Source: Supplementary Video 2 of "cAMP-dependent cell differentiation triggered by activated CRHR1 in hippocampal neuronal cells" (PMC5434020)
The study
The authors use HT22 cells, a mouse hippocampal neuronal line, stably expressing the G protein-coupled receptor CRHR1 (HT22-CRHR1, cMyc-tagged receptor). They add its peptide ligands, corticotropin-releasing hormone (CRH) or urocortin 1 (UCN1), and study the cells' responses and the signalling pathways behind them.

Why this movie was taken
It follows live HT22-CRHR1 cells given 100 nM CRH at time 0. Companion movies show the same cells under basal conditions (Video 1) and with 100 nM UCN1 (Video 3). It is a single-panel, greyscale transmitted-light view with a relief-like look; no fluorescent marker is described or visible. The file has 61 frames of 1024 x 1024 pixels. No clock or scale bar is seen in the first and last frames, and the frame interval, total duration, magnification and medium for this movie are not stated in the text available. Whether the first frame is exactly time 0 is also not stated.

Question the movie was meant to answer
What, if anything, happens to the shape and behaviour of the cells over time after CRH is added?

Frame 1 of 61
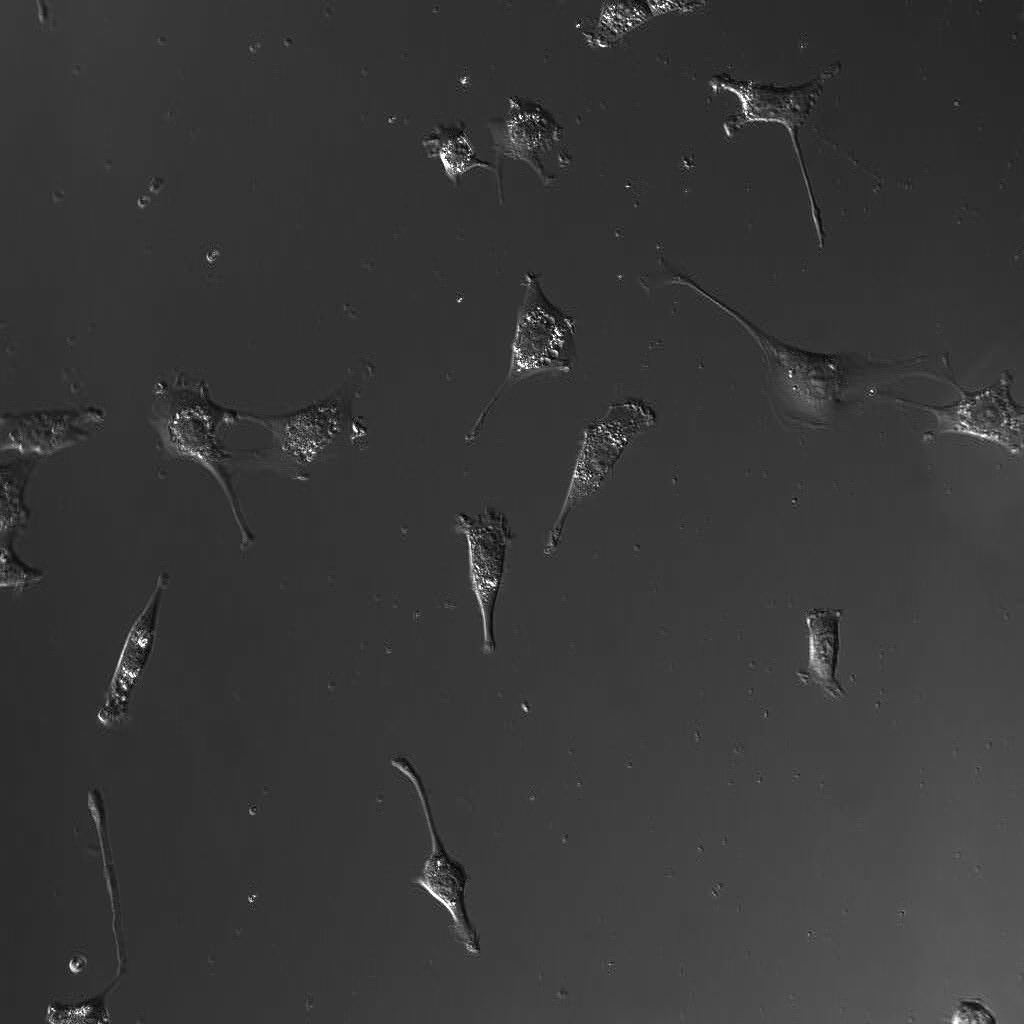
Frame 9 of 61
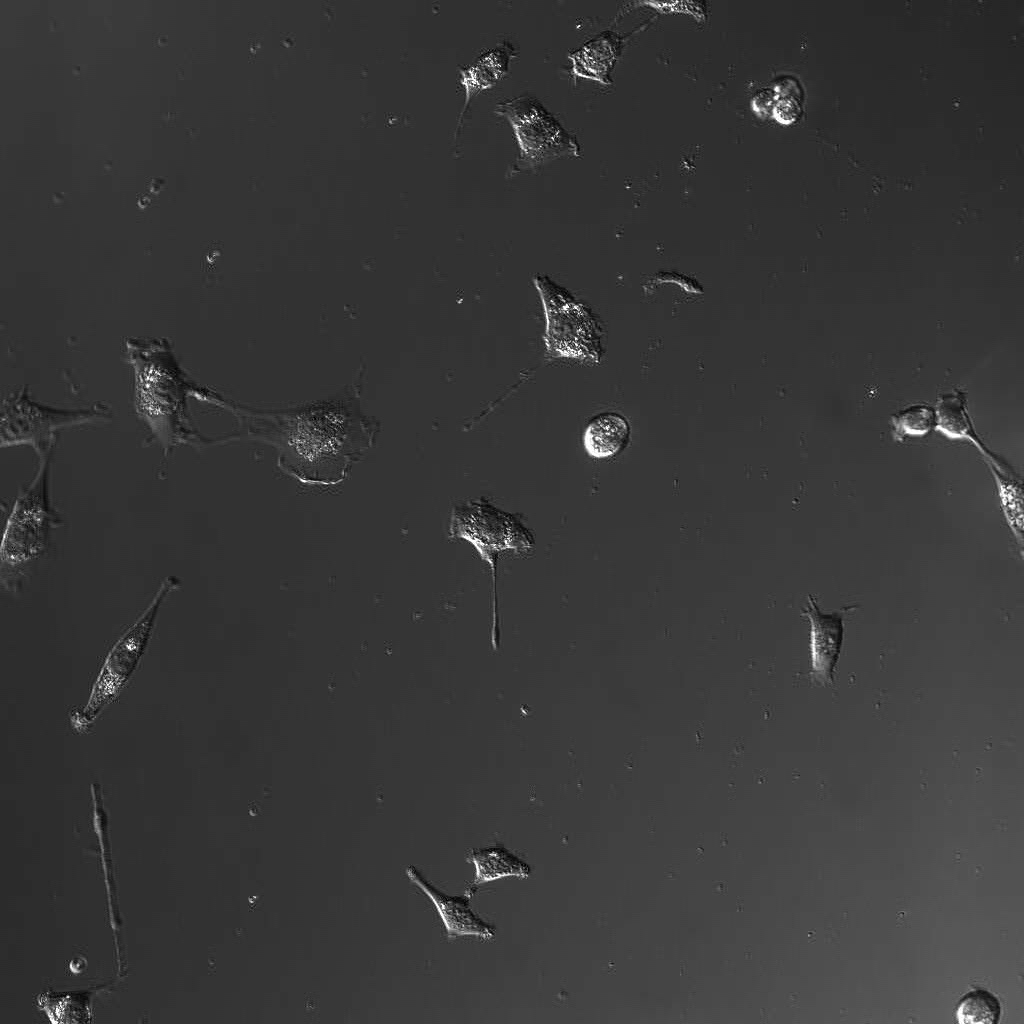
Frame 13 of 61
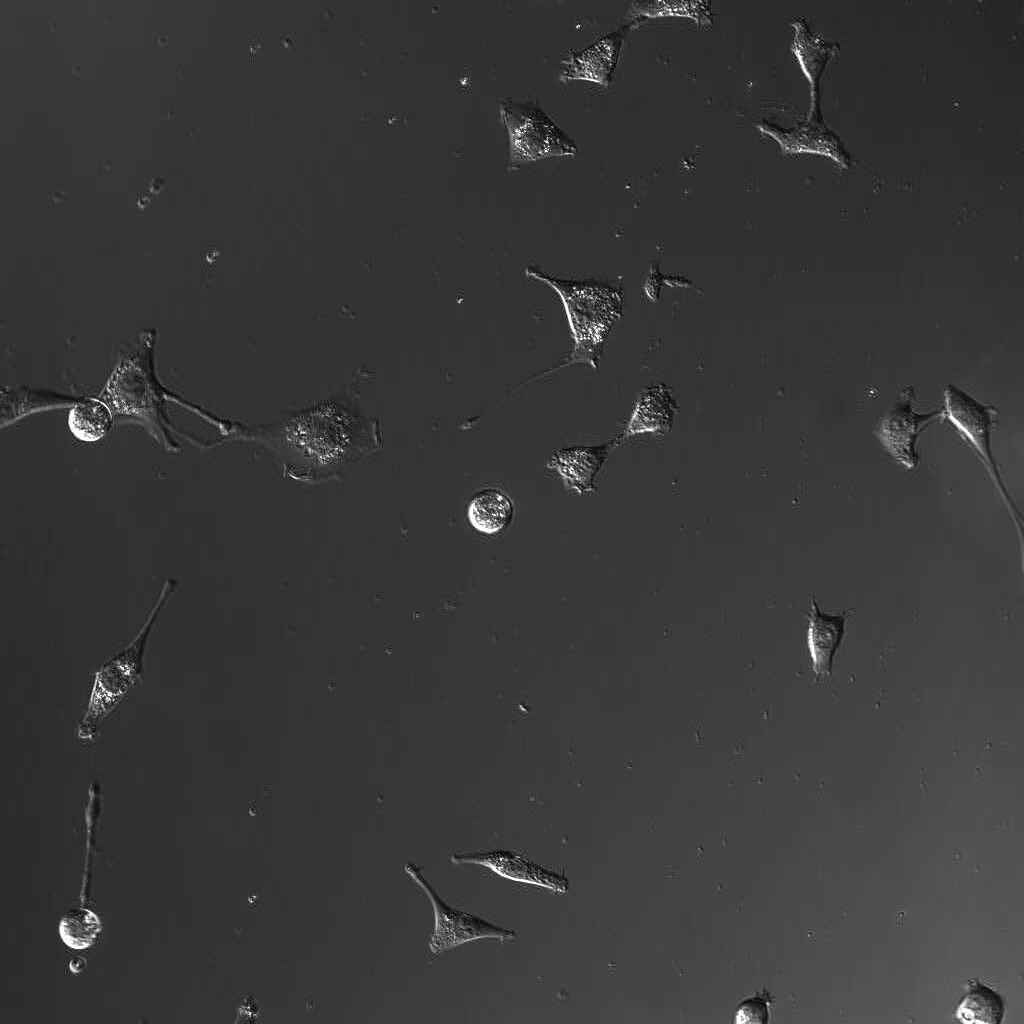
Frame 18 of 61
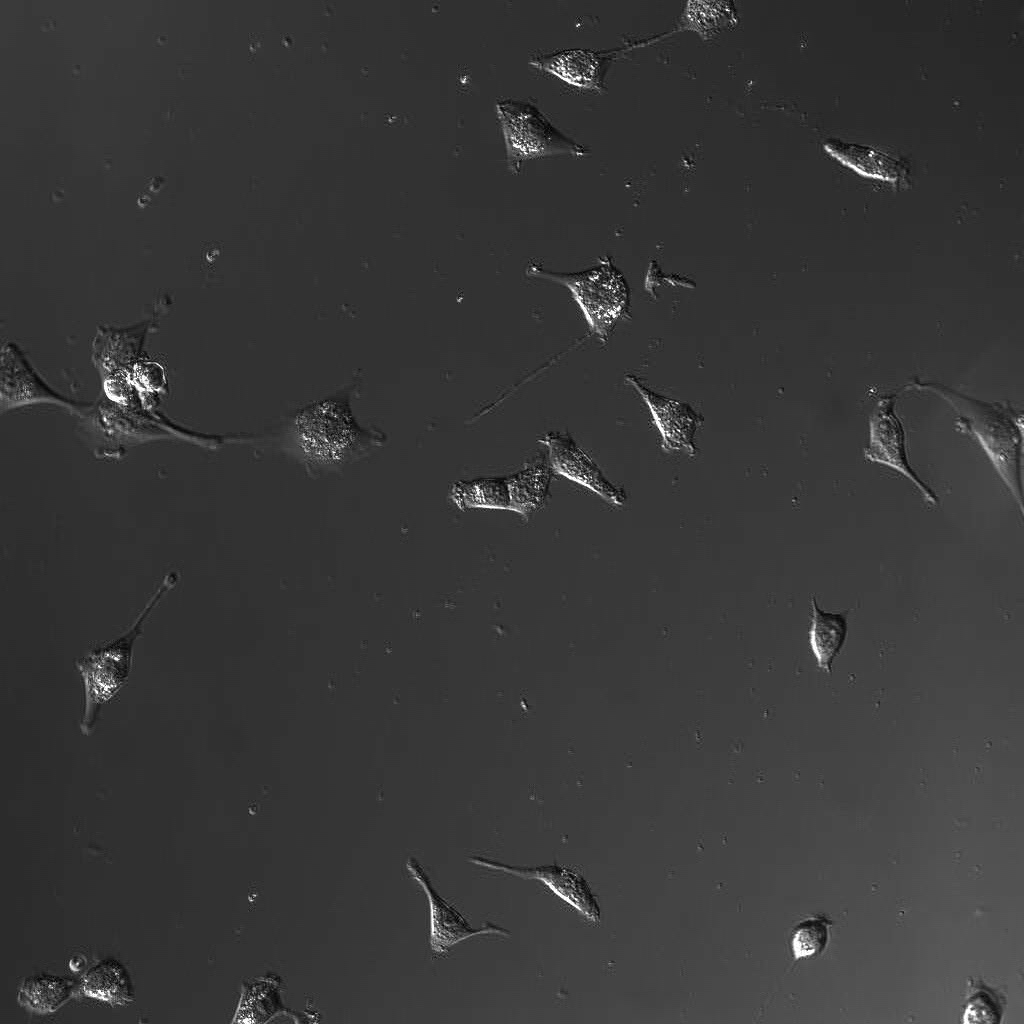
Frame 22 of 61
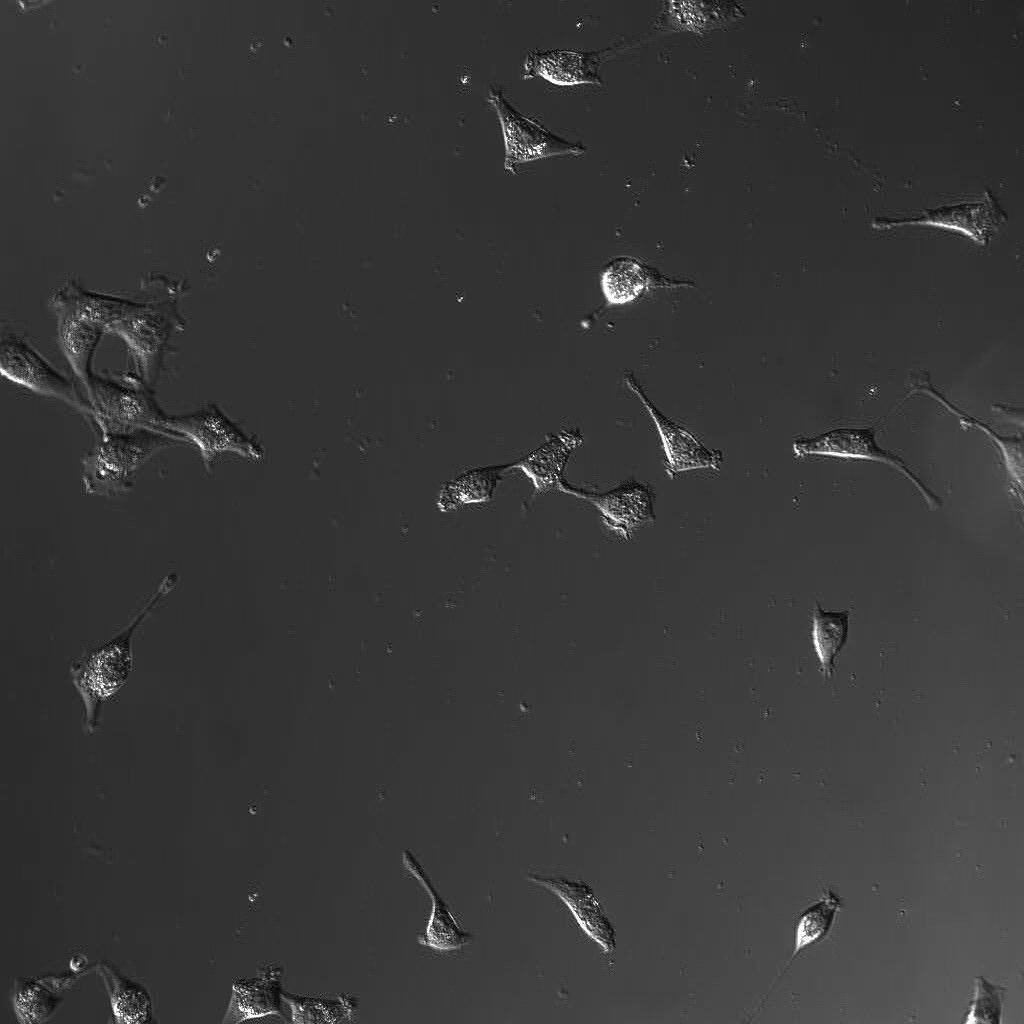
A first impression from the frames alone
Division nearly stops while the field fills up and processes lengthen. Seen: by my count about 11 cleavages fall in frames 4-25, about 3 in frames 26-38 and only about 2 (lower centre near 46, upper left near 55) in frames 39-61, although more cells are then available to divide. My notes said mitosis dominates early but did not treat the per-cell fall as a result. Most of the cells present at the start divide within the first 25 frames, which looks partly synchronous. Inference: CRHR1/cAMP signalling may slow cycle entry. Alternatives are a medium change that releases a synchronised wave, nutrient loss, or a refractory period because most cells are newborn. It matters because cell-cycle slowing with process build-up is what a differentiation-like switch would look like.

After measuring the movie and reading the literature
Early divisions fade with or without hormone
In one film of hormone-treated brain-derived cells I counted about 12 divisions in the first 8 hours and 2 in the last 7, but the one film of untreated cells went from about 13 to 2, so the fall alone does not show that the hormone slows division.

The test that the hormone reading needed was the untreated movie, and it came out against it. Blinded counts, more fields, a cell-cycle reporter and films in a stated medium are also needed and cannot be done here.

What is seen: in the one CRH movie I count about 12 divisions in frames 1-25, two or three in frames 26-38 and two in frames 39-61, while visible cells rise from about 18 to 37. Frames are 20 minutes apart, so the rate falls from 0.068 to 0.007 per cell-hour (p=5e-4; p=0.025 under a harsher recount). The one untreated movie goes from about 13 to 2, among about 48 late cells, and the one UCN1 movie from about 15 to at most one (four late frames not viewed). The fall does not differ between CRH and basal (p=1.0). Processes lengthen by eye and covered area rises in all three; process length was not measured.

The measurements have weak points. All division counts are by eye, by one unblinded reader; two automatic detectors failed on mitoses I could see. Crowding makes the late basal count the least certain. Two late events against two cannot exclude an extra CRH effect, which the paper's other assays do show.

What is untested is the cause. I infer a shared culture history: founders divide in the first eight hours, so most later cells are newborn, and they may lack serum. In a model of the CRH film, a 16-hour cycle predicts about 12 late divisions, against the two seen; 20 hours predicts five or six (P=0.075) and 24 hours about three (P=0.45). Newborn age alone is therefore enough only with a slow cycle. The paper's neurite assay uses OptiMEM, its text names serum deprivation, and serum-free basal cells grow slowly in Fig 4e. The medium of the videos is not stated.

The nearest paper I opened is the source itself. It reports growth arrest with CRH and UCN1 and a rise in G0/G1 from 69.2 to 84.9% with CRH, but in the passages I read does not count divisions in the films or note that the control also falls quiet. Completion of mitosis followed by exit after mitogen loss is described elsewhere (PMC10338338, abstract only).

What is left is small: a real fall, shared by three films of one field each, and a caution that these films alone should not be taken as evidence of hormone-induced arrest.

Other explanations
1. CRHR1/cAMP slows cycle entry (first reader's). For: Figs 4 and 5 show fewer cells and more G0/G1 with CRH (69.2 to 84.9%) at 24 h. Against as cause of this fall: basal falls equally (13 to 2 against 12 to 2, p=1.0). But 2 vs 2 late events cannot exclude even a large extra CRH effect. Sole or main cause about 15%; an added contribution is quite possible. 
2. Newborn refractory period alone. For: most founders divide within 8 h; survives at 24 h (P=0.45). Against: fails at 16 h or less (P<0.001). About 15%. 
3. Medium change released a synchronised wave. For: tight UCN1 burst, f10-18. Against: basal divisions spread over f4-26; no starvation or release is described for the videos. About 10%. 
4. Imaging damage or nutrient loss. For: would hit every film; a few blebbing deaths late. Against: most cells keep moving and extending. About 10%. 
5. Counting artefact: mitoses missed in crowded fields. For: basal is the most crowded, so its late count is the weakest and the comparison could be biased. Against: a fall from 12 to 2 in the sparse CRH field is too large. Under 5% for CRH, perhaps 10% that basal late divisions were undercounted enough to matter.

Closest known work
PMC5434020 (source; opened, nearest opened paper): same cells and ligands; growth arrest and G0/G1 accumulation with CRH, and slow basal growth without serum. Left as new: only per-cell division timing in its films, and that the untreated film also falls (13 to 2). 
PMC10338338 (abstract only, not opened): without mitogens, cells leave the cycle unless they reach mitosis and divide first. Same form as the pattern here if serum was absent; whether it used these cells is not known to me. 
PMC9912616, PMC1481568 (abstracts only): restriction points after mitogen loss; general background. 
PMC9871236 (opened, selected passages): HT22 cells extend neurites under differentiation conditions; no division timing in the passages returned. 
PMC9239930 (abstract only): serum is often removed to arrest and synchronise cells; different line, SH-SY5Y.

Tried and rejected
Two automatic detectors of rounded cells: a simulated DIC dome template missed or weakly scored mitoses visible by eye; shape segmentation picked debris and dead cells and gave more late hits in basal (19 of 23 at one threshold), nearly all one or two persistent objects. Both failed the positive control and were dropped. Texture coverage includes debris halos and is a rough trend only. Spliced or repeated frames: differences change smoothly in the main movie, so rejected.

